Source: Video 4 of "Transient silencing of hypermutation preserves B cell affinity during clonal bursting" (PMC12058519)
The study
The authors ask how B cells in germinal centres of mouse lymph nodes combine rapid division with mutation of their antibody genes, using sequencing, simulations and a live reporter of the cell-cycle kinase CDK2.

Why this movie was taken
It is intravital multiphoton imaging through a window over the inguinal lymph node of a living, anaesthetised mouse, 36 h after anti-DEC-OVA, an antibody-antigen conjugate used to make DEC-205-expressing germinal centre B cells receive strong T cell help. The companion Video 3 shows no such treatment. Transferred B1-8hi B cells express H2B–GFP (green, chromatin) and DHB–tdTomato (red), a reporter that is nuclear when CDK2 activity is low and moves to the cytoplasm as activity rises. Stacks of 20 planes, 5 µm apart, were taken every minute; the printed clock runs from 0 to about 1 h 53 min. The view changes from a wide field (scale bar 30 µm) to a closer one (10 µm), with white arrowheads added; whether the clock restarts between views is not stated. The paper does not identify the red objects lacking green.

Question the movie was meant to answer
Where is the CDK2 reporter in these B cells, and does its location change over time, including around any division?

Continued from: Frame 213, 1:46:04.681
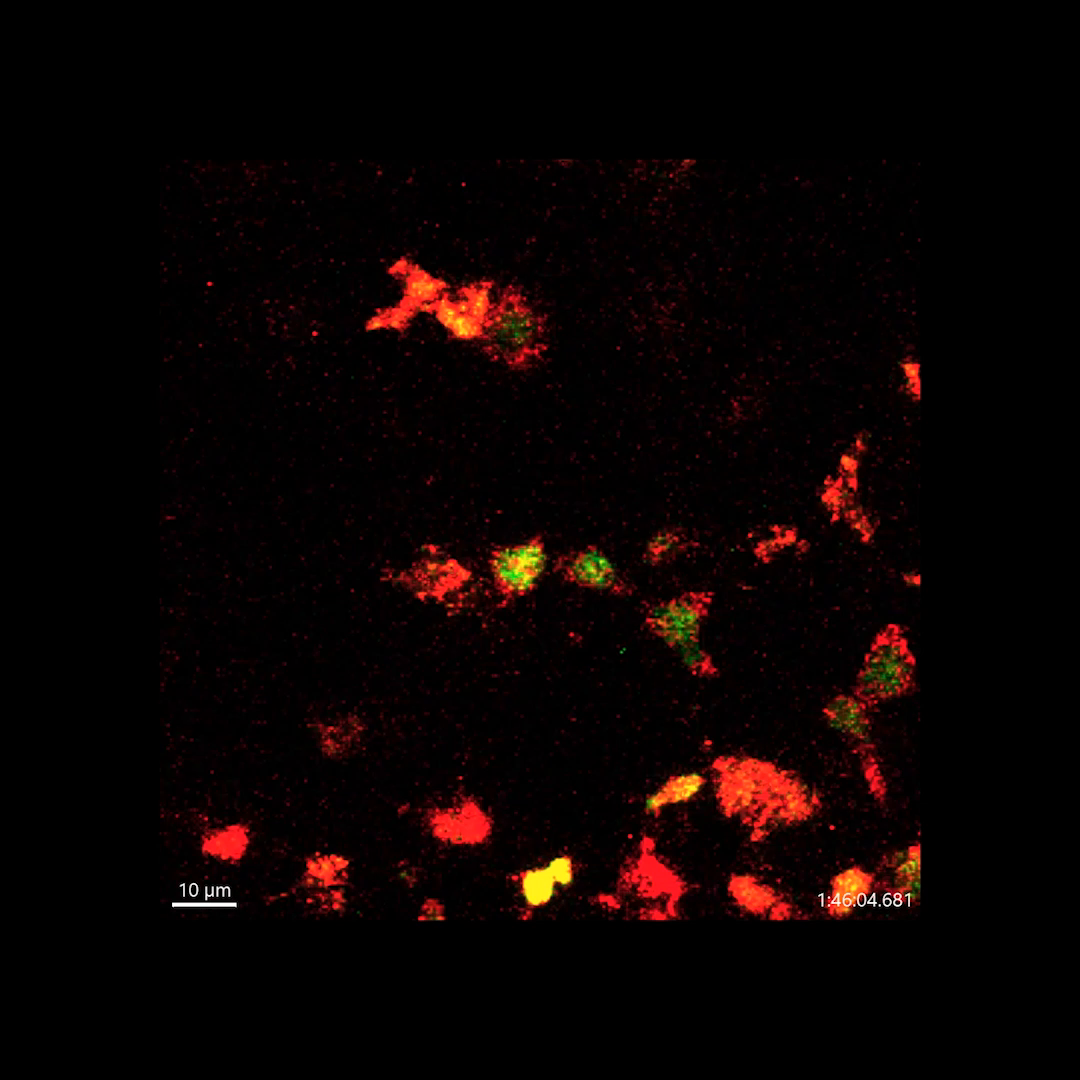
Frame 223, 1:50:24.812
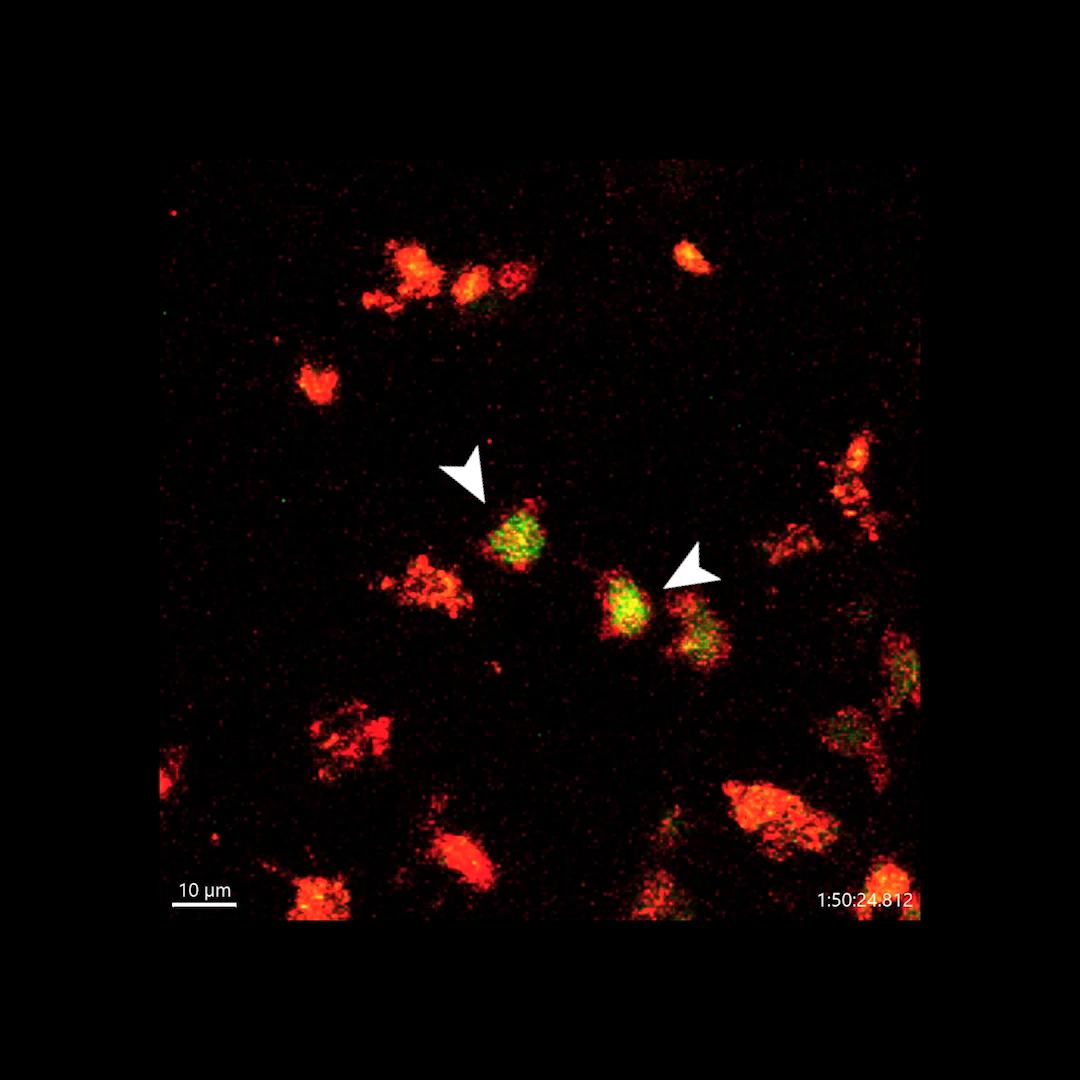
The divided cell's two probable daughters now crawl apart, still in a low or intermediate CDK2 state about 30 minutes after the inferred anaphase. Their separation grows from 11 to about 20 µm, and arrowheads mark both again. The right daughter brightens again by 1:47, supporting its earlier dimming as a depth change. It stretches at 1:49 with DHB–tdTomato at both ends of its H2B–GFP nucleus, then shortens by 1:50 with reporter mixed through the nucleus and along one side. This looks like resumed migration reshaping the cytoplasm, not CDK2 switching on and off within a minute. The left daughter stays mixed with a thin, patchy rim.

The dim-H2B neighbour touches the right daughter at 1:49 and parts from it by 1:50, so it is a separate cell. Neither daughter shows sustained reporter exclusion, so neither has clearly returned to high CDK2 activity. That would fit a post-mitotic pause, but also daughters that keep an intermediate level and cycle on.

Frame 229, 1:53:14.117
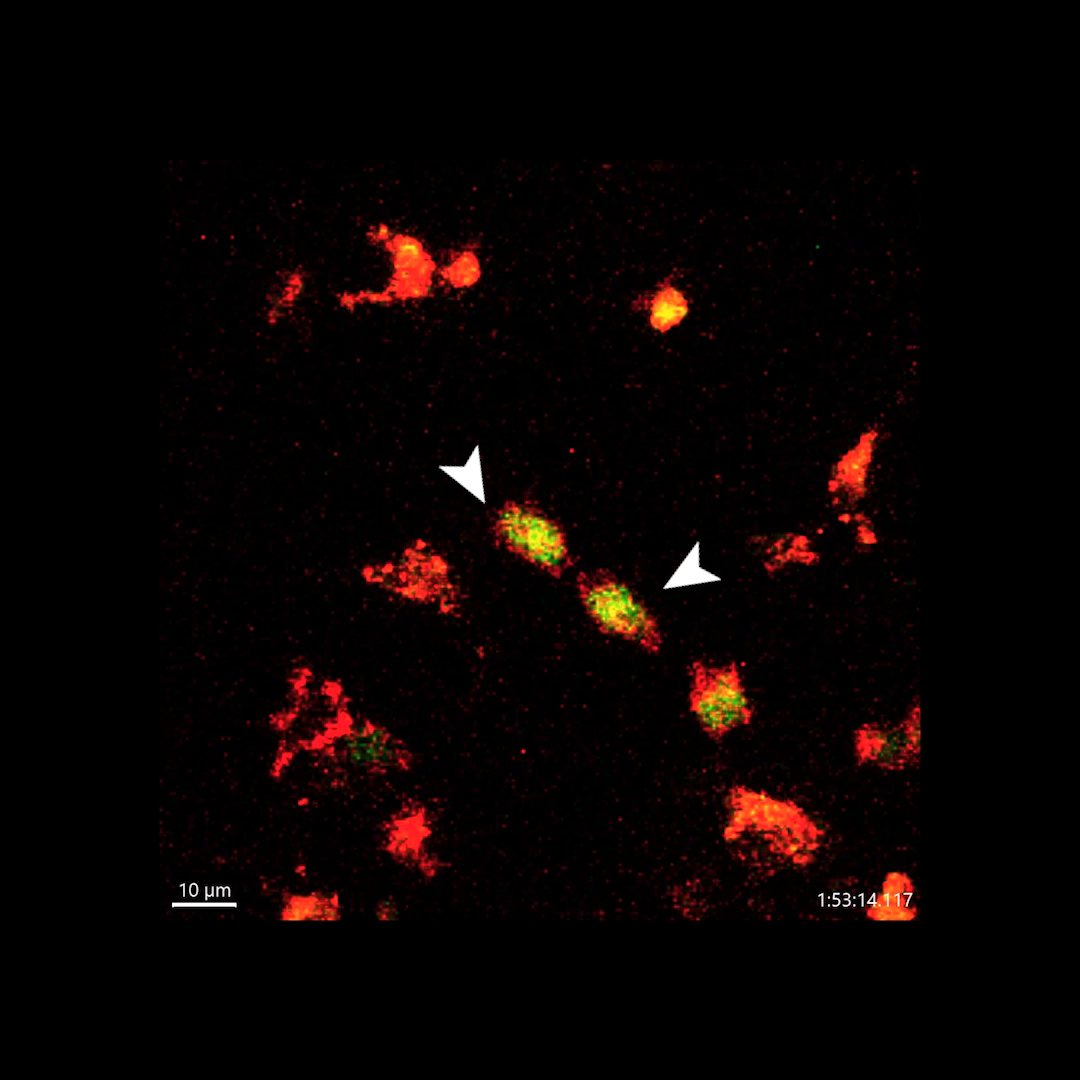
The two probable daughters remain in a low or intermediate CDK2 state about 32 minutes after the inferred anaphase. They also stop crawling apart: their nuclei close from about 20 to 17 µm by 1:52 and stay near there, so the separation at 1:50 was temporary. This is compatible with the 14 µm seen in the wide view at 1:57.

By 1:53 both are elongated along a shared line, with DHB–tdTomato mixed through their H2B–GFP areas and extending into tips at the ends. The tips nearly meet, perhaps as the crawling cells touch; a lasting cytokinetic bridge is possible but not resolved. These tips and thin rims probably represent cytoplasm being reshaped, since neither nucleus becomes clear of reporter, which is about two-thirds as strong around each nucleus as over it.

The dim-H2B neighbour touches the right daughter with its reporter-rich tail at 1:51, then crawls away. The daughters' pattern does not decide between a pause and continued cycling: worm cells that will divide again also carry nuclear or intermediate reporter about 25 minutes after anaphase (PMC7880687).

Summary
Antigen delivered by anti-DEC-OVA lets germinal centre B cells win strong T cell help. In other work this drives several rapid divisions. DHB–tdTomato leaves the nucleus as CDK2 activity rises.

From time zero many helped B cells already looked CDK2-active, carrying the reporter as a rim or cap around H2B–GFP nuclei while crawling past stationary, macrophage-like cells. Several probably divided: a less certain candidate at 12–22 min, clearer ones at 46–48 min and 1:18–1:20, and another at about 1:49–1:53. The best-followed cell kept its rim from at least 0:48 to 1:06, lost it by 1:09 when the nuclear envelope probably broke down, held its chromatin in a ring to about 1:17, and formed two chromatin masses by 1:21. Reporter then lay over and around both daughter nuclei to 1:53.

These daughters could be pausing or cycling on. In worms, cells that divide again also leave mitosis with intermediate CDK activity that then rises (PMC7880687).

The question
The movie answers partly. Before division the reporter is mainly cytoplasmic: many cells show this at 0:00, and in the followed cell it was typically about 1.6 times stronger around the nucleus than over it from 0:48 to 1:06. Location does change. Reporter spreads through the chromatin region within about two minutes, at 1:06–1:09 here and at 1:03–1:05 in another arrowed cell, best explained by envelope breakdown instead of falling CDK2 activity. It then lies between, beside and over the new nuclei at 1:21–1:27. From 1:38 to 1:53 it is mostly weaker around the daughter nuclei than over them (about 0.7 times), close to an evenly mixed cell. That rules out strong exclusion but not intermediate activity. The pair born at 46–48 min shifted more clearly, from about equal to about half by 1:05.

About 32 minutes is too short to show a lasting pause or prompt re-entry. In untreated Video 3, one arrowed pair also regained nuclear reporter, about 8–10 minutes after separating. One followed pair in each movie, displayed differently, cannot show a treatment effect.

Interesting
1. The dividing cell's daughters moved only about 14 µm together between 1:21 and 1:46, while neighbours crawled tens of micrometres. Division may suspend migration and keep sisters near the same helper T cells. But the earlier candidate pair was 30 µm apart by 0:33, and the 0:48 pair 25 µm apart by 1:05, so closeness is not general. Confidence is moderate for this cell, low for its purpose. Tracking many divisions with labelled T cells would test it.

2. Compact bodies bright in both markers moved, stretched and touched the large granular cell around 1:12, 1:21–1:24 and 1:36–1:46 without clear engulfment. They may be living CDK2-low cells, but fragments of dead germinal centre B cells also migrate and are caught by stationary macrophages (PMC7614509). Confidence is low either way. Caspase and viability reporters, a macrophage label and sorted-cell DNA content could distinguish these.

3. Nuclei of apparently CDK2-active cells became bars or crescents and recovered, probably through squeezing. This may strain chromatin during S or G2. Confidence is moderate for deformation, since overlap can mimic it, and low for strain. Envelope-rupture and DNA-damage reporters, with migration inhibited, would test this.

